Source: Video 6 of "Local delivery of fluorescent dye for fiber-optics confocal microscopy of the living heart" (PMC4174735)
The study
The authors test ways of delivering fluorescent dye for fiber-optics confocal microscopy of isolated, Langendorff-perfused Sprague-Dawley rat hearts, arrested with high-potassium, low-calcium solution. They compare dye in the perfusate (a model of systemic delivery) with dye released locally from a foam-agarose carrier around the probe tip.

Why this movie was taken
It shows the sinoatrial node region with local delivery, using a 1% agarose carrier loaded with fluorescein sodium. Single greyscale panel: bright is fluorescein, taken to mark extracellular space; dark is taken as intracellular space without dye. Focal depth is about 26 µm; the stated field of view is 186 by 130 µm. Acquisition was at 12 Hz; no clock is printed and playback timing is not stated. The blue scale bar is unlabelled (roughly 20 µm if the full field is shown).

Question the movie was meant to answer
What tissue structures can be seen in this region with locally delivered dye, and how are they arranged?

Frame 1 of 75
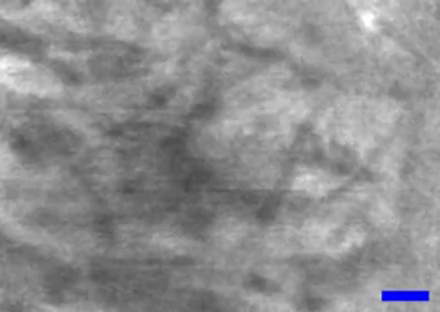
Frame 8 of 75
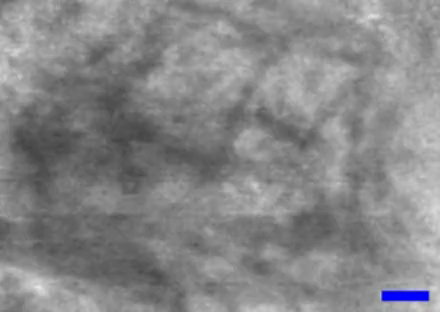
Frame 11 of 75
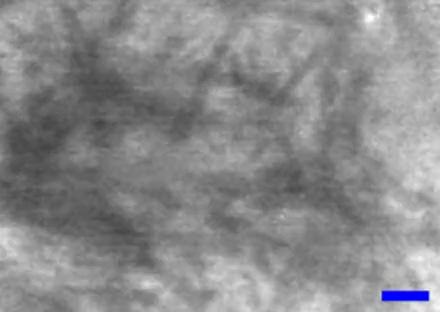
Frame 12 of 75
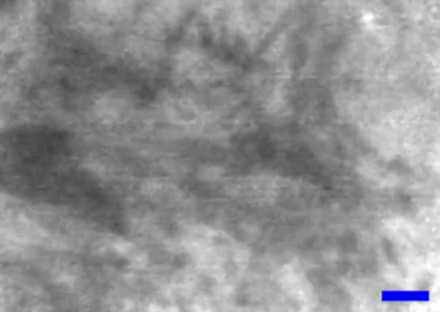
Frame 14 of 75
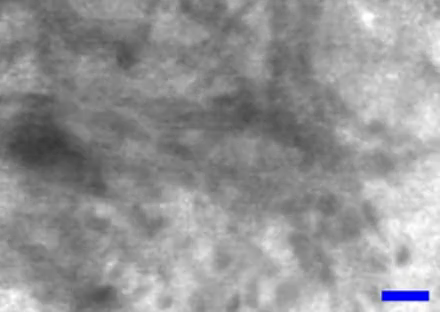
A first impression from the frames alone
Lattice of straight fine strands could be capillaries seen in negative contrast. Seen: straight strands of similar narrow width run obliquely, are joined by cross-links at steep angles, and enclose rounded dye-rich compartments. The pattern survives slides of tens of micrometres. The background takes dark as intracellular space. Known: capillaries are of similar calibre, and dye-free perfusate would be dark when dye is supplied only from the surface. Inference: part of the 'reticular' pattern taken as nodal cell architecture may be microvasculature, which would matter for segmentation and for recognising the node with local dye. Slender nodal myocytes or nerve processes explain the same shapes.

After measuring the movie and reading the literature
Thin dark strands in pacemaker tissue: identity unresolved
Thin straight dark strands do cross the dye-lit tissue around a rat heart's pacemaker, and three of the four measured are as narrow as capillaries, but without a vessel or cell marker the movie cannot show whether they are dye-free vessels or slender cells.

The node is a tangle of pacemaker cells, matrix, nerves and vessels. With dye supplied from the surface, anything dye does not enter is a shadow, so both a cell and a capillary flushed with dye-free perfusate could look dark. The tests that would separate them, a second tracer inside the vessels, a cell marker or a focus series, do not exist in this movie. Identity therefore stays open.

The strands themselves are real. At the one site examined they travel with the tissue in 5 of 5 frames (7-11) over about 34 um, while the fixed bright spot stays put; frame 12 could not be matched. All four hand-picked segments exceed 150 surrogate images. Against this, the left arm does not exceed 5% of random lines laid in the same patch, a null that the strands themselves contaminate.

The claim of a similar narrow width holds for 3 of 4 segments: 4.4, 4.9 and 5.7 um. The fourth, the cross-link, is 10 um and about twice as deep. Filled vessels in Videos 7 and 8 measure 5.3 and 6.4 um, so the three thin segments have capillary calibre. But the dark gaps between those vessels are just as narrow, 5.6 and 6.7 um, and the few dark ridges found without hand-picking in this movie have a median of 7.8 um. Width cannot name them. The joins may also be strands at different depths, since the optical section is about 10 um.

Three weak observations lean towards cells: the thick cross-link and the arm that merges with a dark body; at most four straight dark strands in Video 3, where dye came through the vessels and capillaries should not be shadows; and a capillary-sized transverse link in Video 4 that is bright under local dye in 5 of 5 measured frames, probably one or two links. The Video 3 strands are fainter, from another site and without their own null. The Video 4 link may be a cleft.

The paper reads dark areas as cells, says dye entering vessels is swept away, reports no nodal vessels, and notes the conflict with a rich vasculature. Figure 5F shows similar dark strands, unmarked. Of the papers I opened, none proposes dark vessels in this tissue; shadow imaging is known elsewhere from abstracts I did not open further.

I put cells or processes at about 55% for most of these four segments, and about 30% on at least one thin segment being a capillary; the fuller reading, that this explains the paper's missing vessels here, gets 25%. An intravascular tracer of another colour at the same site would settle it.

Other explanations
1. Dye-free capillaries in negative contrast, about 30% for at least one of the three thin segments. For: 3 of 4 segments at 4.4-5.7 um against 5.3 and 6.4 um for filled vessels and 3.1-7.6 um for mouse nodal capillaries; the paper says dye entering vessels is quickly removed and the node is richly vascular. Against: the 10 um link (1 of 4); unbiased dark ridges wider, median 7.8 um; dark strands also under perfused dye (at most four). In Video 4, local dye, a capillary-sized transverse link is bright (5.1-6.6 um, 42-54%) in 5 of 5 measured frames, probably one or two links rather than five; whether it is a vessel or a cleft is unknown. Calibre does not discriminate: dark gaps between vessels have the same width.
2. Nerve bundles: about 8%, counted inside the 55%; no marker.
3. Collagen bundles excluding dye: about 8%; untested.
4. Noise, compression or texture picked by eye: about 5%; coherent motion in 5 of 5 frames and the surrogates speak against, the left arm's failure in the random-line null speaks for.
5. Telocyte processes: unlikely, 0.1-0.3 um in human node against 1.9-2.4 um resolution.

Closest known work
Nearest opened: PMC4174735, the source: same movie, same reading of dark as cells, and the missing-vessel problem; left over is only the untested idea that some dark strands are dye-free vessels. PMC4725960 (opened at keyword passages): same group, node recognised by reticular extracellular space; passages found do not treat vessels as dark structures. PMC8259512 (opened at keyword passages): mouse node capillaries 3.1-7.6 um by CD31; different species, fixed labelling, no dye shadow. PMC5742677 (opened at keyword passages): human node telocytes, too thin. Not opened, abstracts only: PMC10570379, PMC8341626, PMC10902105, shadow or negative-contrast imaging with extracellular dye in other tissues. PMC3928358, the group's 2013 nodal identification paper, unavailable. So a previous statement of the idea cannot be excluded.

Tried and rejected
Went against or failed: the left arm fails the random-line null; the automated ridge census finds too few dark ridges in the blurred nodal movies (about 0.5 per frame in the main movie, 0.1 in Video 3) to compare density, although it recovers about 13 vessels per frame in Videos 7 and 8, so no absence is claimed; dark gaps between vessels are as wide as vessels, so width is not an identity test; one Video 3 strand gave 5.3 and 9.4 um in two frames. In Video 3 frame 21 a thin bright line, 3.3 um and 16%, runs beside a dark strand; it could be a perfused vessel or a cleft and was not followed. Shift search at frames 47-49 is unreliable, so later cumulative drift is not used. Not run: a null for the Video 3 strands, tracking of the Video 4 link, Figure 5F matching, Videos 1 and 2 (five-movie limit reached).

